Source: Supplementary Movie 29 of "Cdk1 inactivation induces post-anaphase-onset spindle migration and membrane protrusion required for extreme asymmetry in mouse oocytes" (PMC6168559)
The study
The authors film live mouse oocytes, removed from the ovary and matured in culture, through the first meiotic division. They follow the spindle, chromosomes and cell outline at high time resolution, and use inhibitors or gene knockdown to test what controls spindle position and how the cell divides.

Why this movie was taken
It belongs to the knockdown experiments. The oocyte was injected with a morpholino against Mos, a kinase acting upstream of MAPK; oocytes given a control morpholino serve as comparison elsewhere. Green should be the spindle (SiR-Tubulin) and red the chromosomes (H2B-RFP), as in the paper's similar movies; the full legend for this movie was not available to confirm this. Fluorescence is a maximum projection of a confocal stack (about 50 µm, 3.5 µm steps) merged with brightfield in one panel. Frames are 5 min apart; the printed clock is hours:minutes relative to anaphase-onset, from -00:10 to 01:30. No scale is known for the movie.

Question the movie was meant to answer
In an oocyte lacking Mos, how do the spindle, chromosomes and cell outline behave around and after anaphase-onset?

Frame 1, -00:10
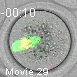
A mouse oocyte is about to divide its paired homologous chromosomes very unequally: one set should stay in a large egg and the other go into a tiny polar body. It has no centrioles, so many microtubule-organising centres and chromosome-driven microtubule assembly build a barrel-shaped spindle. In normal oocytes, actin-dependent forces carry this spindle toward the cortex, and anaphase then sets where the furrow cuts. Mos activates MAPK through MEK; other work links this pathway to spindle migration and to softening of the cortex by remodelling actin and myosin II. Mos-deficient oocytes often make oversized polar bodies. The knockdown asks how the spindle and cell surface behave without that input.

Ten minutes before anaphase, this oocyte is in late metaphase I. The presumed SiR-Tubulin signal shows a long spindle lying roughly along a cell radius, already off-centre, with its outer pole almost at the cortex and its inner pole near the cell middle. So reduced Mos has not left this spindle central, though whether it migrated or formed there is unknown. The chromosomes, presumably H2B-RFP, form a broad mid-spindle mass with some material toward the inner pole, which may mean imperfect alignment, although projection could exaggerate it. The cell is still round inside its zona pellucida, with no furrow or bulge.

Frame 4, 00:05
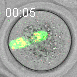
The oocyte has entered anaphase I: it is pulling homologous chromosomes apart and lengthening its spindle. The broad chromosome mass spreads along the spindle at 00:00 and by 00:05 has split into two sets. This rapid split fits APC/C-driven separase activation, known from other work to cleave cohesin along chromosome arms. Spindle microtubules now concentrate around each set, with a much weaker midzone between, probably as overlapping microtubules slide apart.

The spindle grows from about half the cell's diameter to nearly two-thirds. Its outer pole advances slightly to meet the cortex, while its inner pole moves farther, past the cell middle. The cortex may block outward growth, so elongation drives one set deeper into the egg. Some chromosome material lies near the outer pole, ahead of its set, supporting imperfect alignment.

The cell remains round, without a bulge or furrow, so chromosome separation has begun before any visible cortical response. In an untreated oocyte from the same study, a small bulge already hugs the outer pole at 00:00 to 00:05. The response here is therefore slightly later, but one oocyte of each kind cannot tie that to low Mos.

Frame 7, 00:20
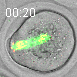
The oocyte's cortex now responds to anaphase: the cell surface draws in on both sides of the outer spindle half, turning the round egg into a blunt cone. A small bulge appears over the outer pole by 00:10 and broadens through 00:20, while the flanks flatten and one becomes slightly concave. RhoA-driven actomyosin contraction, known to power cytokinesis, probably squeezes the flanks and pushes cytoplasm into a weaker cap. The drawn-in zone is broad, with no sharp furrow yet.

The spindle does not advance into this bulge: its midpoint keeps the same distance from the opposite cortex and its inner pole stays deep. Normally the spindle speeds up just after anaphase-onset and pushes into the membrane, raising a protrusion less than twice its own width; Mos depletion severely blunts that burst (PMC7341875). In an untreated oocyte from this study, nearly half the spindle sits in a narrow protrusion by 00:20. Here the cortex seems to change shape around a spindle that stays put.

The chromosome sets move farther apart and closer to their poles, while the spindle lengthens only slightly, so most of this later separation resembles anaphase A. Microtubules fill the once-weak midzone, probably as a central spindle. A few chromosome fragments or stragglers sit beyond the outer pole, against the cortex.

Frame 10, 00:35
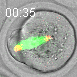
The oocyte now begins cytokinesis, turning its broad constriction into a furrow that marks off a large cap. One flank folds in sharply by 00:25 and deepens, while the opposite flank indents less. Shadows crossing the cell beside the outer chromosomes suggest the furrow is curving around it, probably as an actomyosin ring. The cap base spans about half the cell's width and nearly three times the spindle's width. In other work, normal protrusions stay under twice the spindle width and are cut from both sides at mid-spindle, whereas wide bulges with a one-sided, off-centre furrow appear when the spindle moves too slowly, and one-sided furrowing occurs in over a third of Mos-depleted oocytes (PMC7341875). This oocyte fits that second pattern, so an oversized polar body looks likely, though the cut is unfinished.

Both chromosome sets compact at opposite spindle ends while spindle length barely changes, supporting anaphase A. The outer stragglers join their set by 00:30, so they were not lasting losses. As the set compacts, its leading edge withdraws from the cap cortex, while the cap itself advances little. Microtubules now fill and thicken the midzone, consistent with a central spindle. The furrow, however, is aimed near the outer chromosomes rather than mid-spindle, so cortical or chromosome-derived cues may also place it.

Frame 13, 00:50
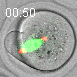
The oocyte is deepening its furrow, but the cut now falls beside the outer chromosome set instead of between the two sets. One flank pinches in more sharply while the cap swells and rounds, probably with cytoplasm pushed in by actomyosin contraction. The opposite flank loses its shallow notch and straightens, so the ingression looks one-sided in this view.

The spindle stops maintaining its length and shortens by about a fifth, bringing the two sets closer together. Both sets move inward along the spindle by similar amounts; the outer one also slides sideways, reaching the cap–egg boundary by 00:50. Tubulin fades over both sets but stays dense between them, as expected if polar microtubules disassemble while the central spindle persists. That midzone lies almost wholly on the egg side and is not pinched, so the furrow has not compacted it into a midbody. In an untreated oocyte from the same study, the furrow already crosses and narrows the mid-spindle by 00:30. Spindle shortening could draw the outer set back, and cortical flow could move it sideways.

A large polar body may therefore fail to capture its chromosomes, although projection blurs which side they occupy.

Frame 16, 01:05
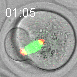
The oocyte is now pinching its cap in from both sides. The flank that had straightened folds in from 00:55 and is clearly notched by 01:05, while the cap rounds into a large sphere. That flank had only lagged, so the earlier one-sided ingression was temporary. An actomyosin ring is probably closing, and cortical tension rounding the cap.

The cap's inner edge now shows through the egg, so the two compartments overlap in this view. The outer chromosomes lie inside that overlap, so either compartment could hold them.

The spindle shortens by roughly another sixth, and this time almost all the approach comes from the inner set, which moves toward the cap while the outer set keeps its place at the boundary. Both sets stay compact and broaden across the spindle ends. The dense midzone becomes straighter-sided but has not narrowed to a midbody, so complete separation is not shown. Sliding may have stopped while microtubules depolymerise, with the outer end perhaps anchored near the furrow, or the closing furrow may be compressing the spindle.

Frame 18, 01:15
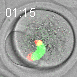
The oocyte's spindle buckles while the cap loses its distinct, pinched-off outline. At 01:05 the spindle was straight; by 01:10 it bends, and by 01:15 it is a strong arc. The chromosome sets end closer together, but the curved microtubule bundle is no shorter, so this is bending rather than the earlier shortening. A stiff central spindle probably remains connected between ends that are being pushed or turned relative to each other. The outer set shifts most, along the egg's boundary, and now appears just inside it.

The flank notch flattens by 01:15, the cap protrudes less, and its inner edge fades except near the opposite notch. At the same time the egg outline rounds up and widens, gaining about 3% in radius to match its pre-division size. The furrow may be regressing, returning cap cytoplasm to the egg, or the cap may be rolling over or under the egg within the zona, which could also twist the spindle. The wider egg outline fits regression, but an egg that relaxes or flattens could look the same, and part of the cap still shows outside it. Neither reading is secure, and there is still no visible midbody.

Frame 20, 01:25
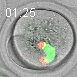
The oocyte's late-anaphase spindle keeps bending and swings around inside the egg outline instead of breaking down. The outer chromosome set travels farther along the egg boundary, about three times as far as the inner set. The sets end slightly closer together, yet the microtubule arc keeps its length. The bundle is therefore being buckled and turned, not depolymerised, and probably remains cross-linked along its midzone, which is still broad with no midbody.

The cap narrows to a crescent against the egg, and its remaining notch slides around the boundary in the same rotational sense as the outer chromosomes. A shadow beside the convex midzone, perhaps the cap's other edge, also shifts that way. This coordinated movement strengthens my view that the cap is rolling over or under the egg, carrying the attached spindle end. Furrow regression remains possible, but the egg outline barely enlarges. Projection still hides whether the outer set lies in the cap or the egg.

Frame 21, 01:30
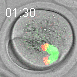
The oocyte's bent spindle now moves largely as a unit, carried sideways along the egg periphery. Unlike the earlier swing, in which the outer set led, both chromosome sets shift by similar amounts in the same direction. They end slightly closer together because the arc folds tighter on its concave side. The cap's remaining notch and the shadow beside the midzone also slide in the same rotational sense, which again fits a cap rolling over or under the egg with the spindle still attached. The crescent persists without clearly shrinking, so furrow regression has no new support.

Ninety minutes into anaphase, the microtubule bundle is still broad, with no visible midbody, so abscission is not shown. The chromosomes remain compact, with no sign of nuclei forming. This Mos-depleted oocyte thus segregated its chromosomes from an off-centre spindle and raised an oversized cap. Its separation, and which compartment holds the outer set, stay unresolved, and attributing this to Mos loss needs the controls.

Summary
A mouse oocyte normally divides unequally by placing its acentriolar spindle near the cortex, then driving the anaphase spindle into the membrane so that an actomyosin furrow cuts off a small protrusion. In this Mos-depleted oocyte, the presumed SiR-Tubulin spindle is already off-centre at -00:10, its outer pole near the cortex. Chromosomes separate by 00:05 as the spindle elongates, pushing its inner pole deeper while the cell stays round. The cortex responds from about 00:10 and the egg is a blunt cone by 00:20, but the spindle midpoint does not advance outward. From 00:25 a furrow cuts in unevenly near the outer chromosomes, and by 00:50 a large cap has formed with those chromosomes at its boundary. The spindle shortens from about 00:40 to 01:05, keeping a dense midzone. From 01:10 it buckles, and by 01:30 it is a horseshoe with both compact sets facing the same side. The cap becomes a crescent, either rolling over or under the egg or partly merging back. No midbody or nuclear re-formation is visible.

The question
The movie answers this partly. Chromosomes separate along an off-centre spindle that elongates mainly inward (-00:10 to 00:05), so low Mos did not prevent an eccentric position or anaphase here; whether the spindle migrated is unknown. What is missing is the outward push after anaphase-onset: the midpoint keeps its distance from the opposite cortex (00:00 to 00:50), whereas in an untreated oocyte of this study it moves into a narrow protrusion by about 00:25 and is pinched at mid-spindle by 00:30. Here the outline deforms broadly (00:10 to 00:20), and furrowing produces a cap nearly three spindle-widths across (00:25 to 00:35). Weak post-anaphase spindle movement, one-sided furrowing and large polar bodies are reported after Mos depletion in other work (PMC7341875). Later, the spindle shortens, bends and swings (00:40 to 01:30). The projection hides which compartment holds the outer chromosomes and whether division finishes. One oocyte, without its control-morpholino partner or a measure of knockdown, cannot show that Mos loss caused these behaviours.

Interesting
First, the central spindle bends into a horseshoe (01:10 to 01:30) without its arc shortening. A rolling cap may be twisting a cross-linked bundle still attached to both compartments, but the egg outline returns to its pre-division size at 01:10 to 01:15, so a regressing furrow is as possible. The bending is clear; the cause is a guess. Three-dimensional membrane imaging would separate these, and laser-cutting the bundle would test whether it is under load.

Second, the furrow cuts beside the outer chromosomes, with most of the midzone on the egg side (00:35 to 00:50). A spindle that does not move outward may let the cortex furrow through the egg itself, off-centre toward the outer pole, as proposed for slow spindles (PMC7341875); cortical or chromatin-derived cues may add to this. I am moderately sure of the offset, given projection. Imaging active RhoA with a membrane marker, while pushing the spindle outward or inhibiting centralspindlin–Ect2, could test this.

Third, chromosome material sits beyond the outer pole at 00:20 and joins its set by 00:30. It may be poorly aligned chromosomes moved by late spindle or cortical forces. I am fairly sure of the rejoining, but not its origin. Kinetochore tracking in control and Mos-depleted oocytes, then chromosome counts, would test this.

